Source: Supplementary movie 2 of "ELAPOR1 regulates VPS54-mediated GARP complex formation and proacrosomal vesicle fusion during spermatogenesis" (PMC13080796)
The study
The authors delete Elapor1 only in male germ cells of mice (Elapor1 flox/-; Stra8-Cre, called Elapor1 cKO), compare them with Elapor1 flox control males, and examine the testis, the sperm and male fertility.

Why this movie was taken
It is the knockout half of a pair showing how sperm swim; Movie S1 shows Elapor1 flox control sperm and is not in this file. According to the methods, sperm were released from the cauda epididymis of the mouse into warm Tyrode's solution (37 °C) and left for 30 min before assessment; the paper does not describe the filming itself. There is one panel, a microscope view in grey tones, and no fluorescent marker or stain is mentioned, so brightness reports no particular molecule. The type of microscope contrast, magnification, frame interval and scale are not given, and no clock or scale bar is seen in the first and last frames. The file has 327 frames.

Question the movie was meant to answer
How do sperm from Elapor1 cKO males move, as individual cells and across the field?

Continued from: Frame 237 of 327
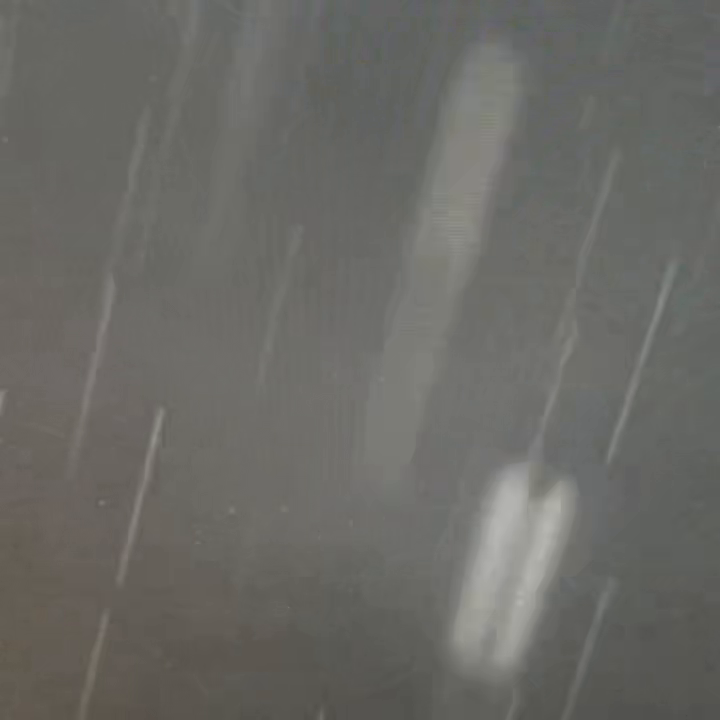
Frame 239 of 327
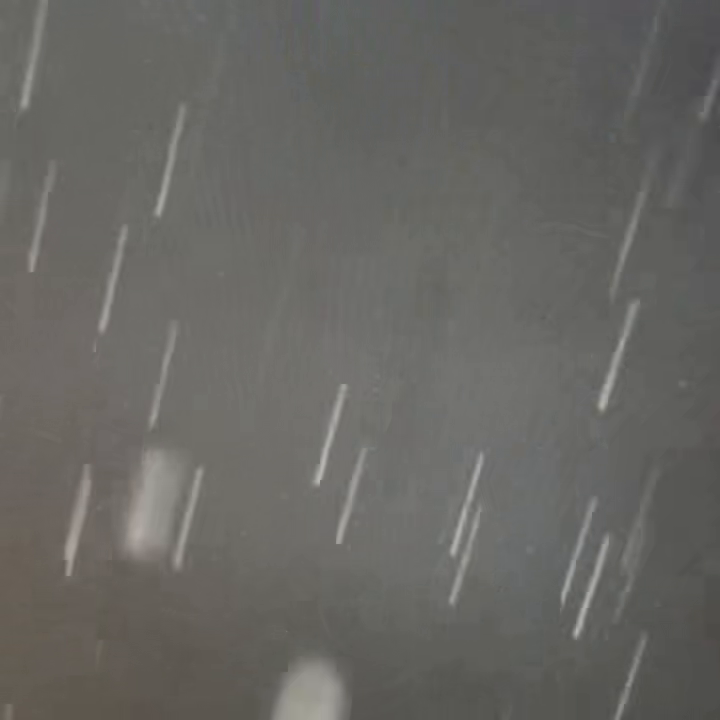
The mutant sperm are still being carried passively, and no flagellar beating can be read here. The large mass has left the view, the second broad body is now leaving, and a fresh group of at least a dozen heads has entered. Their streaks are about half as long as one frame earlier, and a third tailless body, smeared over a similar length, slows with them, so the slide or camera is slowing rather than the cells losing thrust.

The streaks tilt slightly more toward one side of the field than the other. This gradual change fits a small rotation of the view, not sperm steering separately. Two or three faint streaks at the right look longer or doubled, probably from overlap, a smeared tail or compression, so they are not evidence of faster cells.

Several heads lie close in pairs, but whether they touch or share tangled tails cannot be seen until the smear clears. Motility in this group remains untested.

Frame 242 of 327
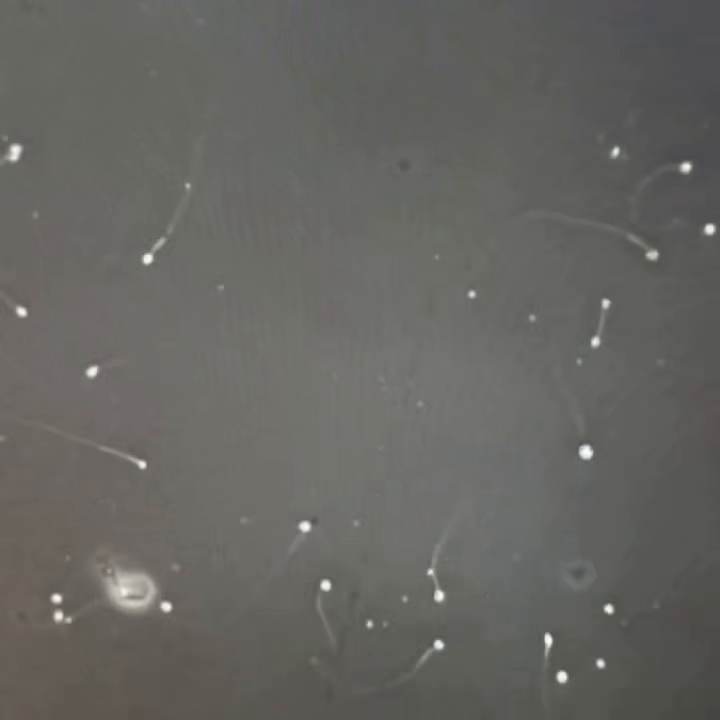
The mutant sperm have been brought to rest in a fresh group, and most that can be resolved still carry attached tails. The streaks shrank together to compact heads as the slide or camera stopped, so this is no change in swimming. With only one sharp view, beating cannot yet be judged; the gently curved tails could be still or caught mid-beat.

Several tails are thicker and brighter just behind the head, probably the midpiece with its mitochondrial sheath. A part that looks normal at this resolution need not supply enough ATP. A small bright bead sits on the tail a short way behind two heads. It could be a retained cytoplasmic droplet, a bend seen end-on or attached debris.

The third tailless body is now a ring-edged mass, perhaps a shed cell or bubble. Of the close heads in the last note, two beside the mass nearly touch, with a faint tail reaching toward it, so sticking is possible there. Most others lie free.

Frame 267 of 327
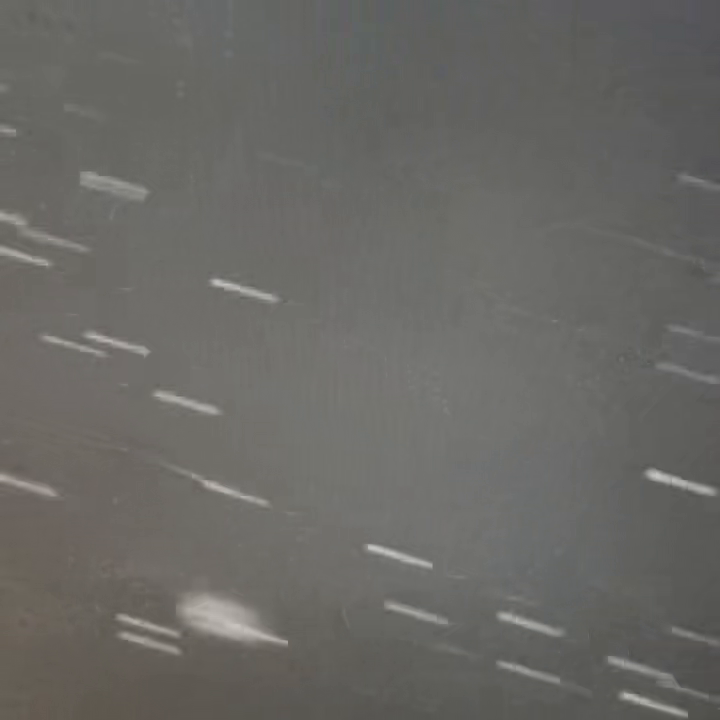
The mutant sperm in this newly settled patch are also mostly immotile, which answers the last note: their attached tails were still, not caught mid-beat. Heads keep their spacing apart from a shared drift near the end, and the brighter flagella, midpiece included, hold their curvature with no travelling bend. One possible exception is the long-tailed sperm at the left, whose head shifts by a fraction of its length relative to its neighbours and whose midpiece straightens slightly. A feeble twitch could do this, but so could pivoting or compression.

The beads on two tails stay at fixed distances from their heads, so they are not travelling bends. A retained cytoplasmic droplet or attached debris remains possible, and the lower tail has a fixed kink at its bead. In other mouse work, mutant sperm that keep a large droplet in the midpiece have sharply bent flagella [PMC9941515], but this movie cannot identify the bead.

Death, low ATP, axonemal failure and sticking remain unseparated. The final parallel streaks are another slide or camera move.

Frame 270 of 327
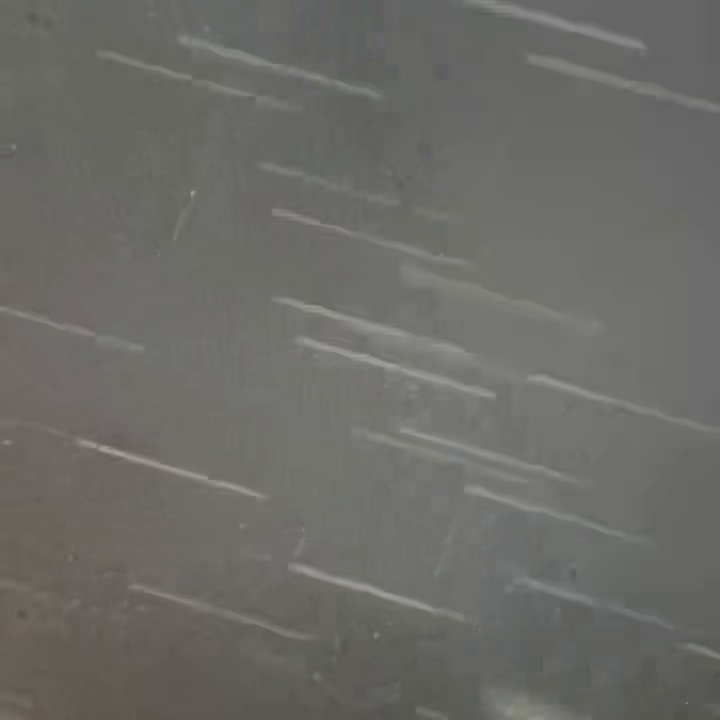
The mutant sperm are again being carried passively, and nothing over these three frame steps shows a flagellum beating. Heads, the large mass and a broad tailless body sweep along the same line, and their streaks grow together to roughly three times their starting length. The slide or camera is therefore speeding up; dyneins switching on separately in each cell would not give every sperm the same direction and speed.

The two heads beside the mass keep their spacing as they are carried toward the edge of view. Neither is left behind, but sticking to the mass or glass and simple immotility would look alike. The possible twitch in the long-tailed sperm from the last note cannot be followed up, because smearing now hides its midpiece.

A few short lines and specks do not share the motion and are probably dirt or compression leftovers, not flagella left behind. Other heads are entering, but their motility is still untested.

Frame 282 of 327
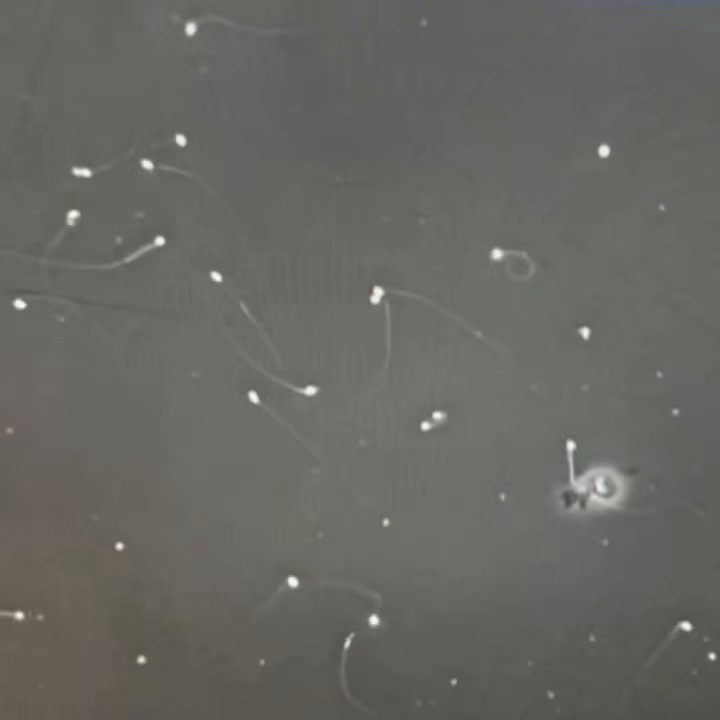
Once the slide or camera stops, most of the mutant sperm are immotile again: heads keep their spacing and the brighter flagella keep their curvature, with no travelling bend. Faint tails only become clearer as compression recovers. Two cells already differ. At the lower left edge a sperm advances head-first by about a head length within a few frames, and near the bottom centre a head shifts by more than half its length relative to its neighbours. Their flagella are probably still powered.

This is the patch of note 174 seen again, shifted so that more cells show on one side. The sperm whose tail runs into the ring-edged mass and the two joined heads with diverging tails keep the same arrangement, so these have not swum off. The moving head at the bottom centre is probably the creeping cell of that note, now a few head lengths from where it was. The hook-tailed cell has turned and its tail has curled into a nearly closed loop, so its shape is not permanently fixed; weak bending or flow during the slide moves could have changed it.

Two bright tail segments begin a short gap from the nearest head; fragile head–tail joints are possible, but so are faint or out-of-focus necks. Death, low ATP, axonemal failure and sticking remain unseparated for the still cells.

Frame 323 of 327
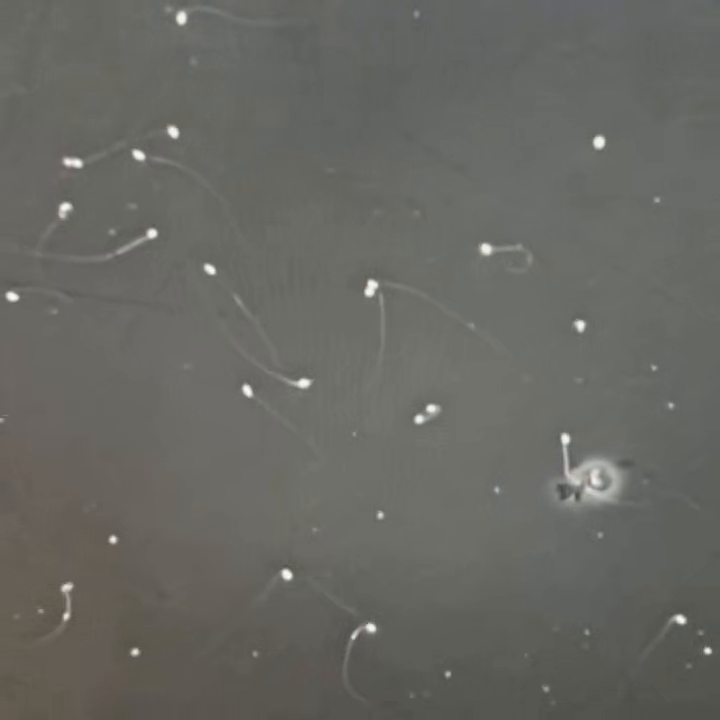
A few of these mutant sperm are clearly moving, although most of their neighbours stay immotile. The cell at the lower left advances head-first by several head lengths, then swings its head upward while its tail changes from nearly straight to strongly curved. The others share only a slow drift, so this cell is propelling itself, though slowly and along a turning path.

Near the bottom centre, a second head swings to and fro, reversing several times, with its widest sweep about three head lengths. That sweep carries it onto the bright end of the tail lying below it, and then part of the way back. A thin tail that had ended beside this head in a sharp bend follows it and straightens. Which of the two tails is the cell's own cannot be settled; the other may simply touch it or be tugged. The reversals show that bending is not a single passive recoil, but the swings carry the cell nowhere.

The loop-tailed sperm's proximal tail straightens, opening the loop into a hook as the head edges away by about half its length. Weak dynein sliding or elastic recoil could do this.

Some axonemes evidently remain powered, so complete paralysis of every cell is ruled out; low ATP, death or sticking could still silence the rest.

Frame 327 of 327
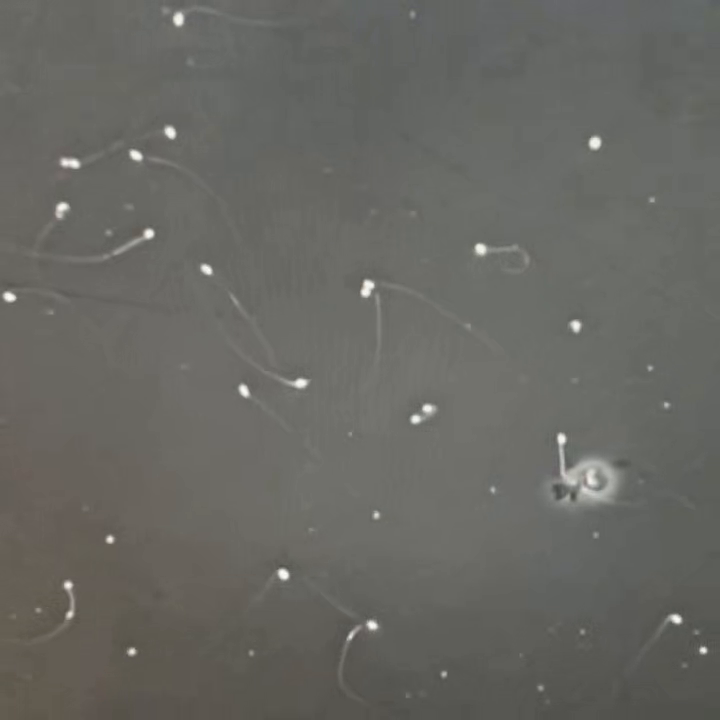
Two of these mutant sperm are still bending their flagella as the movie ends, while most neighbours stay immotile and share only a slow drift. Relative to them, the lower-left cell shifts its head and the bead on its tail sideways, and the midpiece bows a little more; the bead keeps its distance from the head, as a retained droplet or attached debris would. At the bottom centre, the head pivots slightly as the tail below it bows the opposite way, continuing the slow swings of the last note. These small, gradual changes make almost no headway, so the dyneins still bend the tail but hardly turn bending into thrust; four frame steps cannot show a full beat.

The loop-tailed sperm barely changes, so its opening has slowed or paused.

Across the patches viewed, the knockout sperm were mostly still, with a few twitching, pivoting or slowly advancing, and none swam vigorously across the field. In the paired control movie most sperm beat vigorously, so this is a real contrast and fits asthenozoospermia. Attributing it to Elapor1 loss still needs repeat animals, viability and ATP tests.

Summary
A mouse sperm swims when axonemal dyneins, fuelled by ATP from midpiece mitochondria and tail glycolysis, send bends along the flagellum. Most of these Elapor1 cKO sperm made no visible bends. In the settled views (roughly frames 1–22, 30–66, 79–127, 137–174, 186–212, 222–234, 242–264 and 277 onward), heads kept their spacing and the clearer tails kept their curvature. Many cells had attached tails, so general tail loss does not explain the stillness; some bright bodies showed no tail. The long parallel streaks, as at frames 128 and 220, are slide or camera moves.

A minority moved. By frame 22 one sperm lurched out and back, ending about one and a half head lengths away, and another slipped out of view; one tail bent weakly by frame 70. Between frames 79 and 127 one head swung out about two and a half head lengths and back, and by frame 174 one sperm had crept nearly a head length. From frame 278 one sperm advanced several head lengths and turned, a second swung to and fro, and a looped tail partly opened. Three further patches (frames 186–212, 222–234 and 242–264) held no clear mover, though those views were short. Some axonemes therefore remain powered. Death, low ATP, axonemal failure and sticking to glass could each silence the rest.

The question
The knockout sperm mostly did not swim: a few twitched, pivoted or crept along a turning path, and none crossed the field vigorously. The paired control movie differs sharply: most Elapor1 flox sperm there bend their tails strongly and shift about. Over the first 21 frames, about two-thirds of tracked control heads (56 of 88) moved more than roughly half a head length, against 1 of 20 here; the control field is more crowded, so some of its tracks may mix neighbouring cells. Beat frequency and speed cannot be given, because frame interval and scale are missing, faint tails suffer from compression, and repeated moves shorten each observation. The final view returns to the patch of frames 137–174, so those cells should not be counted twice. One movie per genotype cannot show that Elapor1 loss is the cause; that needs more animals and viability and ATP tests.

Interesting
1. Some tails carry a bright bead at a fixed distance from the head, one at a kink (frames 242–267) and one on the bending lower-left cell (frame 327). These could be retained cytoplasmic droplets. Mouse cauda sperm can carry small ones normally, and in another mutant a large droplet accompanies a sharply bent flagellum [PMC9941515]. The beads are clear, their identity uncertain. Count them in both genotypes and examine them by electron microscopy.

2. The moving cells bend slowly and swing to and fro, reversing several times (frames 278–327), yet gain little ground. Dyneins can therefore act and reverse, but too weakly or in too few cells; low ATP, partial sticking or poor bend propagation would look similar. Confidence is moderate. High-speed filming on non-stick slides, viability staining, ATP assays and reactivation of demembranated sperm with ATP would separate these.

3. One cell's tail was an open hook at frames 137–174, a nearly closed loop when the patch came back at frame 278, and a hook again by frame 323. This suggests a folded, flexible tail rather than a permanently misassembled coil, though flow during the slide moves, recoil and weak sliding all fit. Confidence is low from one cell. Compare coil frequency in fixed sperm across epididymal regions, osmolarities and genotypes.

